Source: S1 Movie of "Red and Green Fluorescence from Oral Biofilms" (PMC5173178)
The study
The authors grow mixed-species biofilms from human saliva in a microfluidic flow system (BioFlux) and follow their natural red and green fluorescence under different growth conditions, using saliva from eight donors.

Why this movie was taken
It is a typical example of the serum condition, meant to simulate gingivitis. Saliva was left in the channel for 1 h to let microbes attach; artificial saliva medium with 10% fetal bovine serum then flowed through at 0.5 dyn/cm2, 37°C, anaerobically. Single panel: grey is brightfield (20x objective); green overlay is autofluorescence (excitation 405 nm, emission 520 nm), with no dye or reporter added. Brightness and contrast were adjusted for display. The methods state one image every 10 min for 12 h, but the file has 121 frames, which does not fit, so the frame interval is unsure. No clock or scale bar is visible in the frames supplied. Image height corresponds to the channel width (channel 75 x 350 µm). The donor and flow direction are not stated.

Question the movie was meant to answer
How do biofilm and green fluorescence change over time in serum medium, and where is any fluorescence located?

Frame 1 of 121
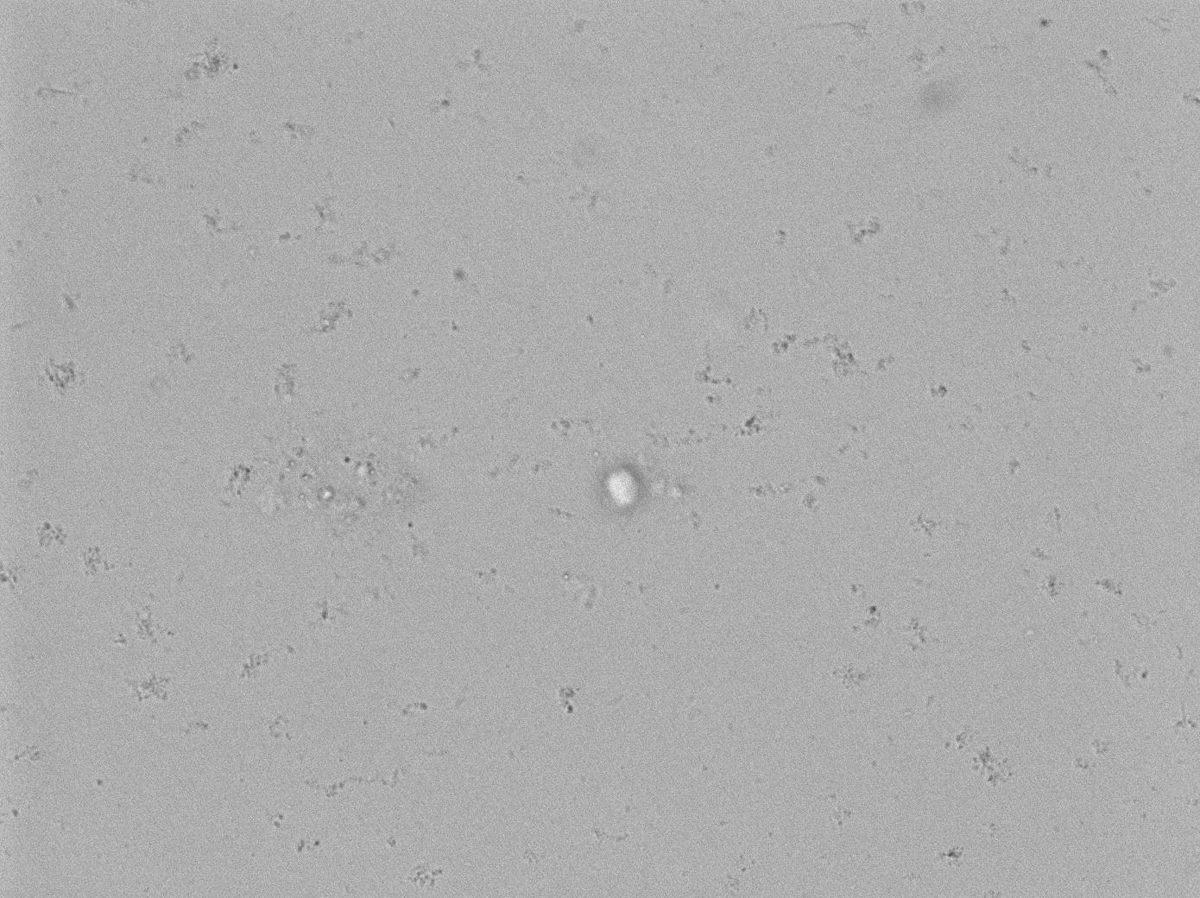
The system is a young oral biofilm: mixed salivary bacteria that settled on the channel floor during an hour without flow and now have to grow under gentle shear. In the mouth, pioneers such as streptococci and Actinomyces bind salivary proteins coating a surface, and other species then join by coaggregation and by feeding on their neighbours' products. Here, anaerobic medium with 10% serum stands in for the protein-rich fluid that seeps from inflamed gums, supplying peptides and probably haem and iron. The experiment asks whether this diet changes biofilm growth and where autofluorescence arises; no reporter is present, so any signal must come from native or medium-derived fluorophores, with flavins one candidate.

At the start, the community is sparse. Small clumps and short, irregular strings of cells, seen by brightfield contrast, are scattered across mostly bare surface, so growth will probably begin from many separate founders. Some were probably already aggregated in saliva. A larger granular patch may be a shed epithelial cell carrying bacteria; the nearby refractile round body could be a host cell or debris. No 520 nm autofluorescence is evident, although a weak signal could fall below the display setting. Species cannot be identified from shape at this magnification.

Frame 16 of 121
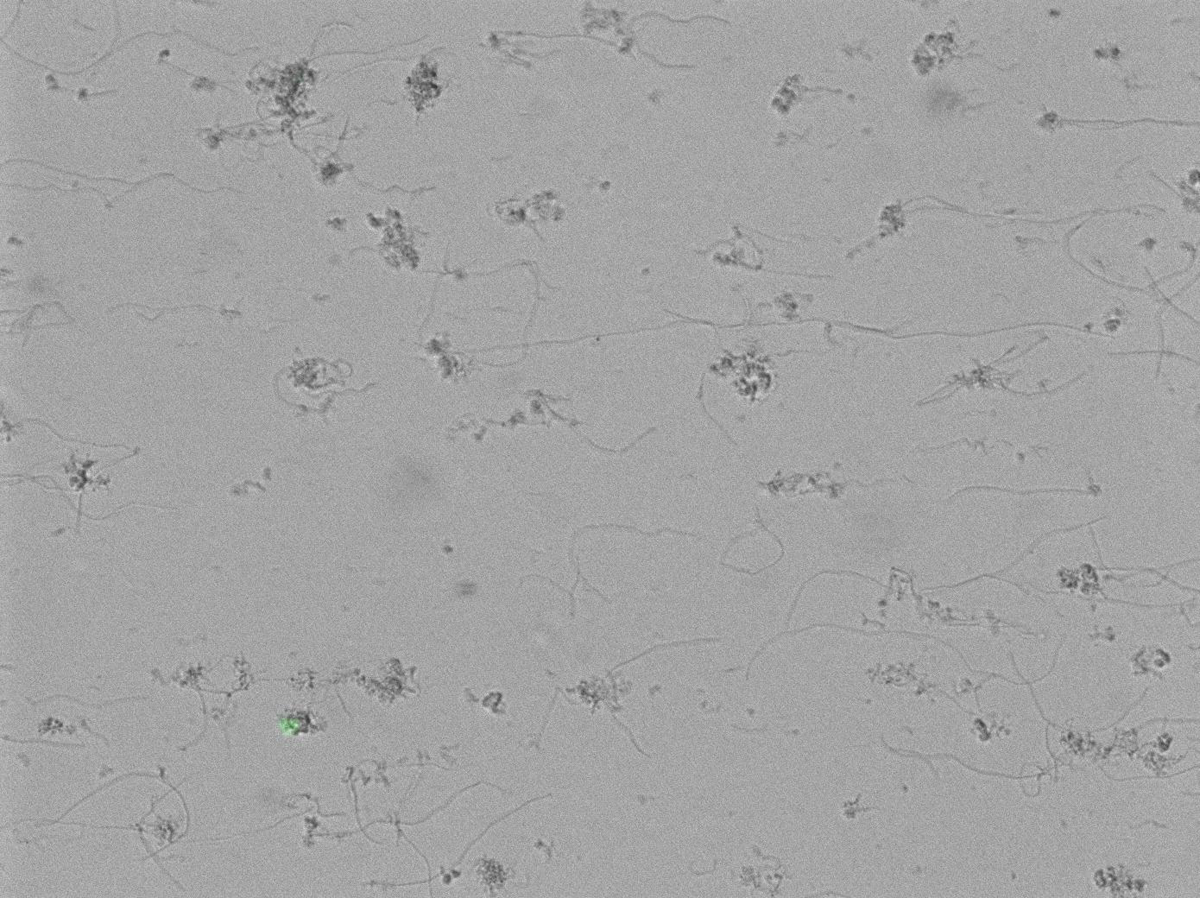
The community first thins and then switches to rapid growth. The epithelial-like patch, the refractile body and many small specks leave early, probably sheared off because their attachment was weak; attached objects fall by roughly a quarter while total cover stays almost flat. After this lag, to about frame 8, cover doubles by frame 16 as clumps become larger and denser, consistent with cells adapting to the serum medium and dividing. Arrival adds mass too: one clump lands near the upstream end early and creeps about 90 µm downstream as it enlarges, probably rolling or sliding under shear.

Filaments then spread out from the clumps, lengthening fastest late in the interval. They are probably bacterial chains or long rods whose daughters stay joined: since every cell in a chain can divide, elongation accelerates. Streptococci are likely candidates, but filamentous species are possible. Many run along the channel, as expected if flow aligns free ends, while loops suggest tethering at more than one point.

Autofluorescence at 520 nm appears faintly in a few clumps from frame 2, including the creeping one. The first bright, lasting site arrives abruptly at frame 8 where little was attached before, then dims by about a third and does not spread. That suggests an already fluorescent particle that landed, rather than fluorophore made by the growing filaments, which show none.

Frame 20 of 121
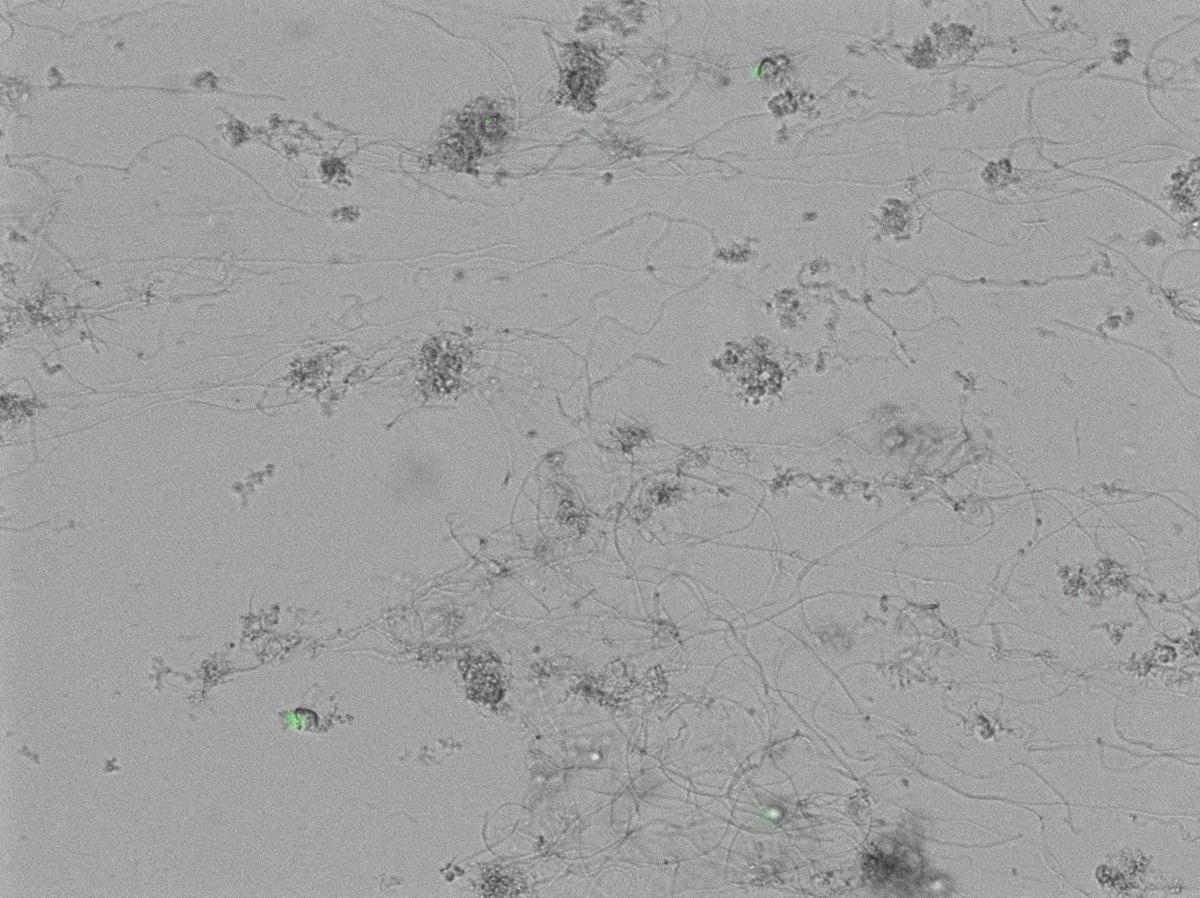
The biofilm is now being rebuilt by transport and entanglement as much as by division. Several clumps creep downstream, the way their free tails trail, so they are probably rolling or sliding under shear while filaments tether them; the one carrying a weak internal 520 nm signal moves about 70 µm further. One new arrival appears to join a smaller clump, making a single larger aggregate.

The biggest change is abrupt: in the last frame step, a tangled filament mat with embedded clumps occupies a previously sparse area. That is too sudden for elongation alone. Strands and clumps probably drifted in and snagged on attached filaments, and some came from nearby, because the surface just upstream is cleared. Each trapped strand then becomes a net for more, while growth continues to supply filaments.

The first bright fluorescent site remains confined to its clump. Other 520 nm signals come and go near the upstream end and along one edge of the channel, and by the last frame two mark refractile bodies, one inside the mat, whereas most biomass shows none. This strengthens the idea that captured particles, possibly host cells or debris, carry fluorophore, though local production is not excluded.

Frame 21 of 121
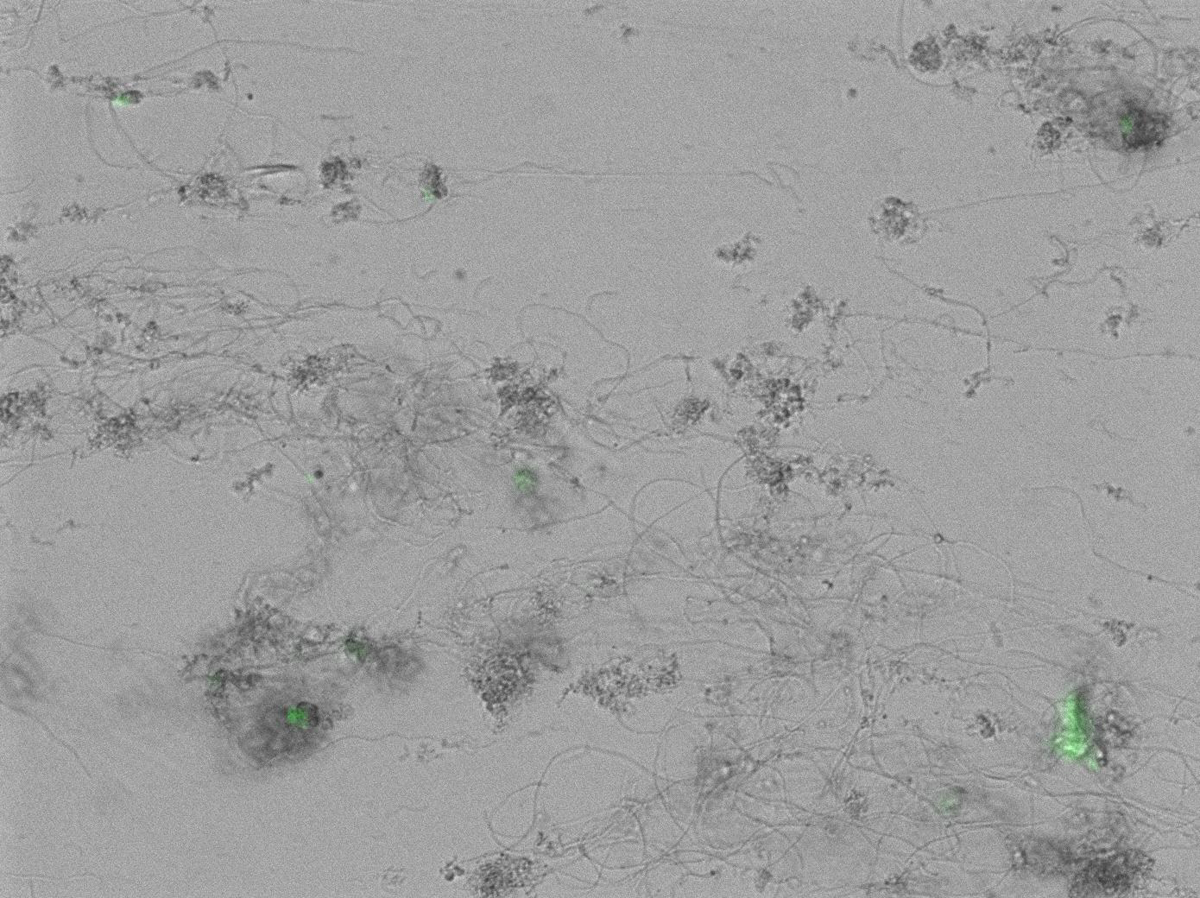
The biofilm turns over within a single frame step, as shear strips weakly held material and new aggregates lodge. Large clumps and most long filaments along one side of the channel are gone, while unfamiliar clumps and tangles sit elsewhere. Fixed landmarks, including the first fluorescent clump and a small aggregate nearby, stay put, so this is real detachment and capture rather than a shifted view. Growing filaments probably increase drag until attachments fail, and the released rafts snag on whatever remains.

The community also gains depth: blurred masses now hang above the focal plane, one over the first fluorescent clump, so tethered aggregates probably extend into the flow.

Autofluorescence at 520 nm now marks many more discrete sites, the brightest an irregular patch inside the tangled mat. Both sites that appeared in the previous frame have gone from their positions. Such fast exchange favours fluorophore-carrying cargo, perhaps shed host cells or debris, over local synthesis; most filaments and clumps still show no signal.

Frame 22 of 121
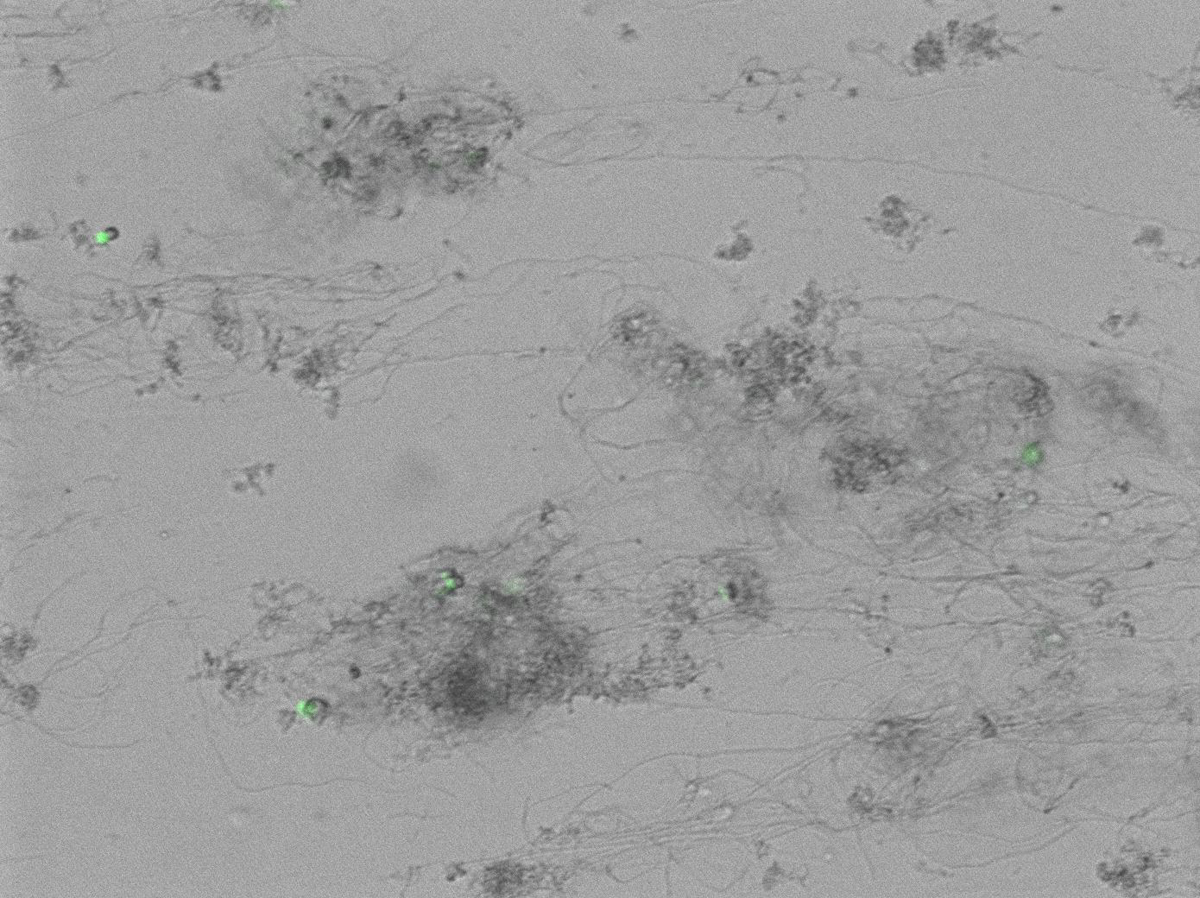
The biofilm is compacting as well as turning over: drag appears to be gathering loose filaments into dense, anchored rafts. The mid-channel tangle is gone, leaving bare floor around a small aggregate that held on. Filaments and clumps now form a thick mat near the first bright fluorescent site, and another compact mass has lodged nearby. Many remaining filaments run straighter and in bundles along the channel, as expected if strands are pulled taut from fixed anchors. A frame step this short probably leaves little room for growth to explain the added mass.

The bright 520 nm patch has washed away with its mat, yet the first bright site persists. Several signals, including that one, now pair with a round refractile body roughly 10 µm across, far larger than most bacteria, making salivary leukocytes or yeast plausible sources. Signals sit on the same side of most bodies, which suggests channel misalignment, so the bodies themselves probably carry the fluorophore.

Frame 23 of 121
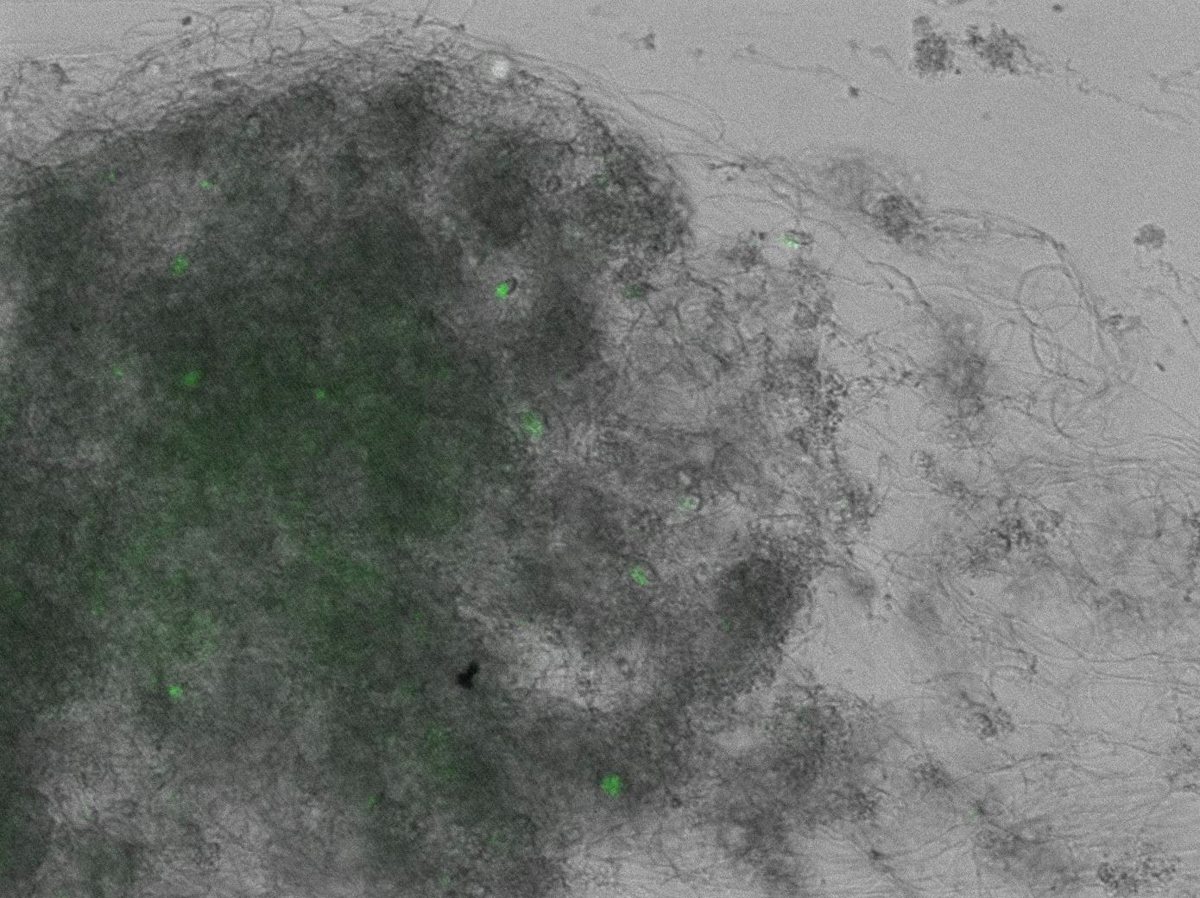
The biofilm gains most of its mass in one step, as a huge raft of matted filaments and clumps now occupies much of the channel. Growth cannot plausibly do this: one frame ago much of that area was open floor, while clumps beyond the raft have held their positions. The raft probably formed upstream and tore loose; its sharp texture means it was moving slowly when imaged, but one frame cannot show whether it has snagged or is passing. Its rounded front and the filaments wrapping its margin suggest a cohesive, deformable network, dense enough to block light. The mats beneath are buried or swept up, and so is the first bright fluorescent site, which can no longer be identified.

Autofluorescence at 520 nm now takes two forms: discrete spots, several on refractile bodies as before, and a new faint, patchy haze inside the thick mass. The haze suggests that bacteria or matrix also carry weak fluorophore, visible only when stacked in depth, so "no signal" in thin filaments may have meant below display threshold. Some dark margins lack haze, so composition may matter too; trapped medium fluorophores or out-of-focus spots could also contribute.

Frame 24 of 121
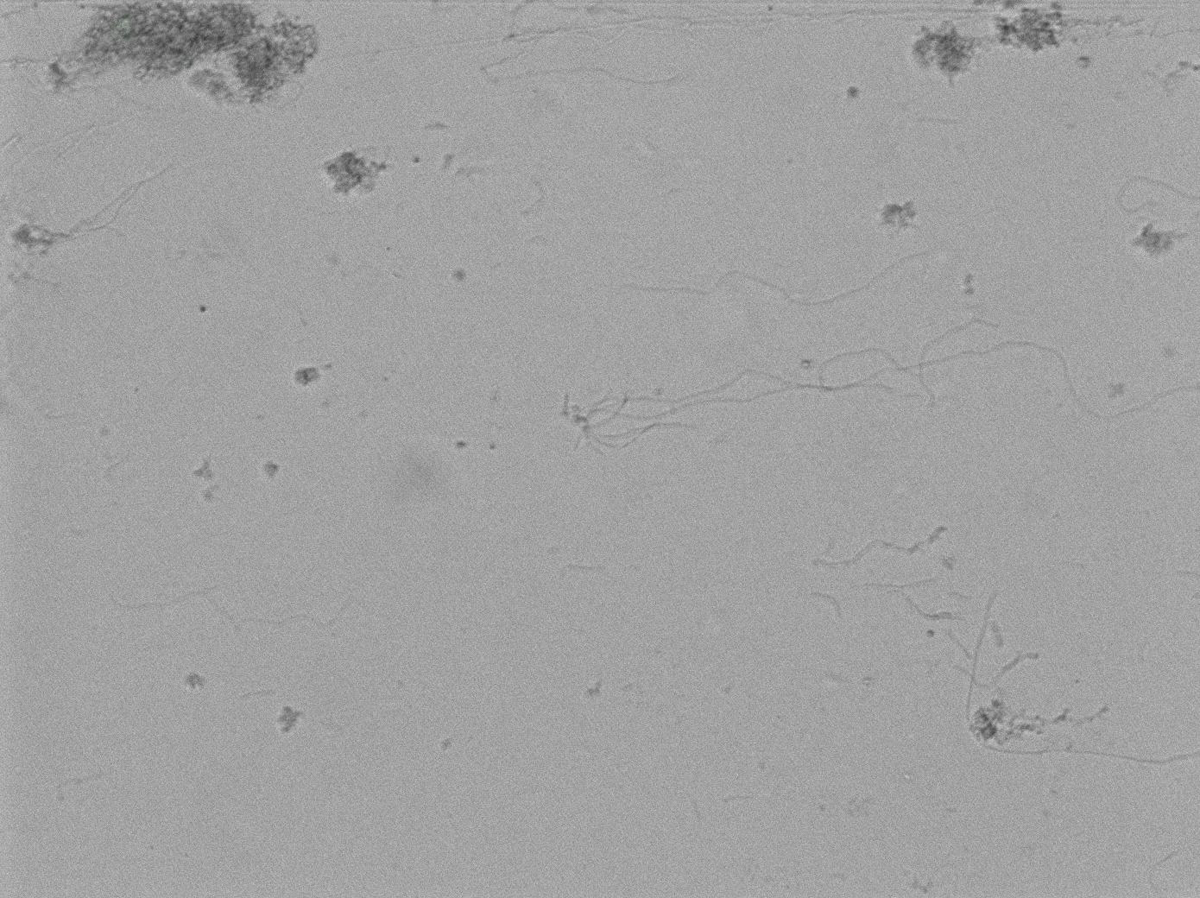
The biofilm sloughs almost completely in one frame step: the giant raft and the mats beneath it are gone, exposing bare floor with a few small clumps and filaments. The raft failed as a cohesive unit, so it was probably held at few points, if at all. A mass obstructing this much channel takes far more drag than single cells do, so large rafts may limit their own residence. This raft was a brief visitor, and its mass was not a lasting gain.

Several compact clumps outside or at the raft's margin stayed in place, so attachment strength, not size, probably decides who persists. A dense mat sits along one side, where flow near the wall is slower. Filaments fan from a single anchor and trail along the channel.

The 520 nm spots and haze left with the raft, leaving at most a faint trace in the edge mat. The haze therefore belonged to the thick mass rather than the bulk medium. Survivors could reseed the floor.

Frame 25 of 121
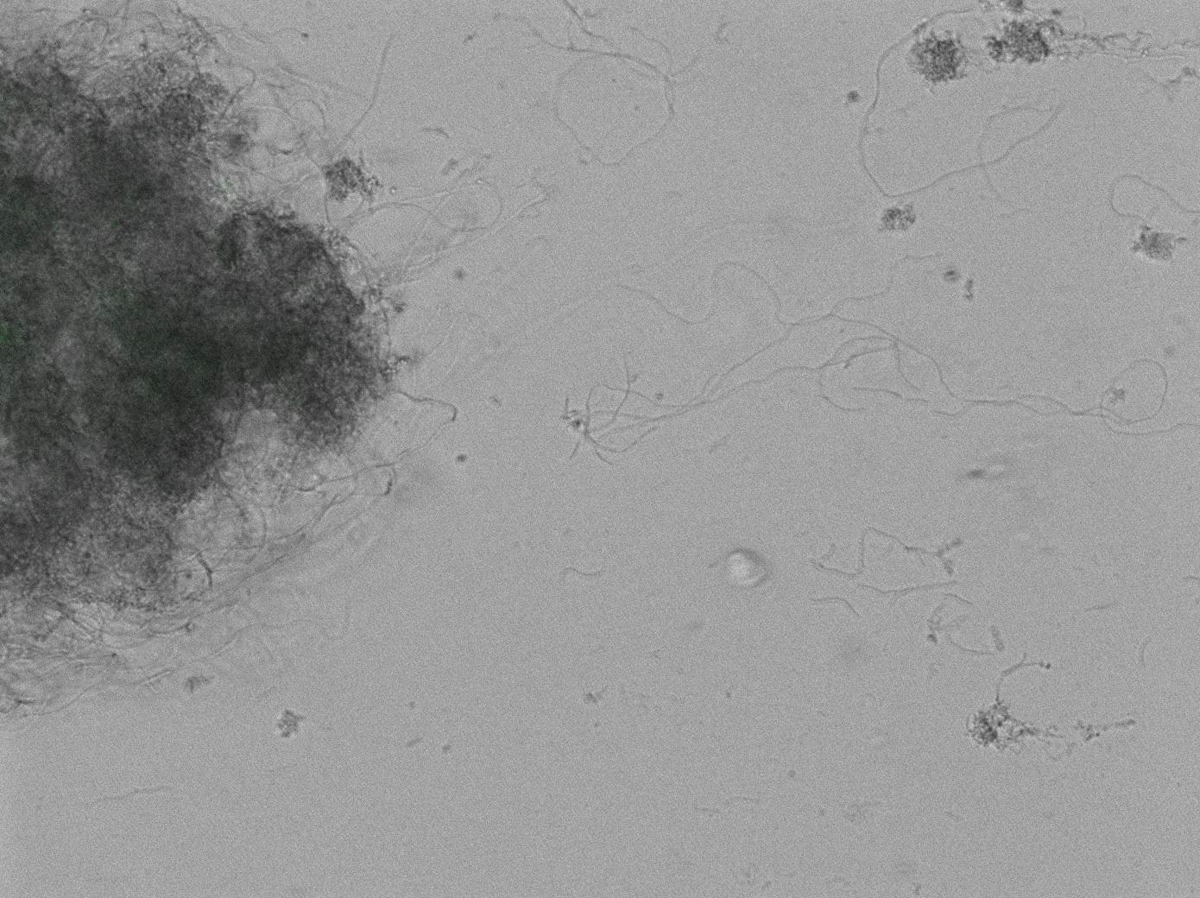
The biofilm receives a second giant raft, one step after the first was lost, so mass here cycles through detachment upstream, arrival and loss. The raft enters from the side the trailing filaments point away from, with a rounded front, and spans roughly three-quarters of the channel width. It has replaced or absorbed the edge mat, while the clumps beyond it remain in place. Its matted texture stays sharp, so it was nearly still when imaged, although one frame cannot show whether it is anchored.

Loose filaments fringe the front and probably help it snag. Downstream, several strands now curl into wide loops, perhaps because the raft slows or diverts the flow; new arrivals could also explain some.

Faint 520 nm haze returns within the thick mass, with a brighter spot at its upstream limit, while isolated clumps and filaments stay dark. This supports a weak signal that accumulates with depth, though patchy composition matters too. A newly arrived refractile body shows no signal, so such bodies are not reliably fluorescent.

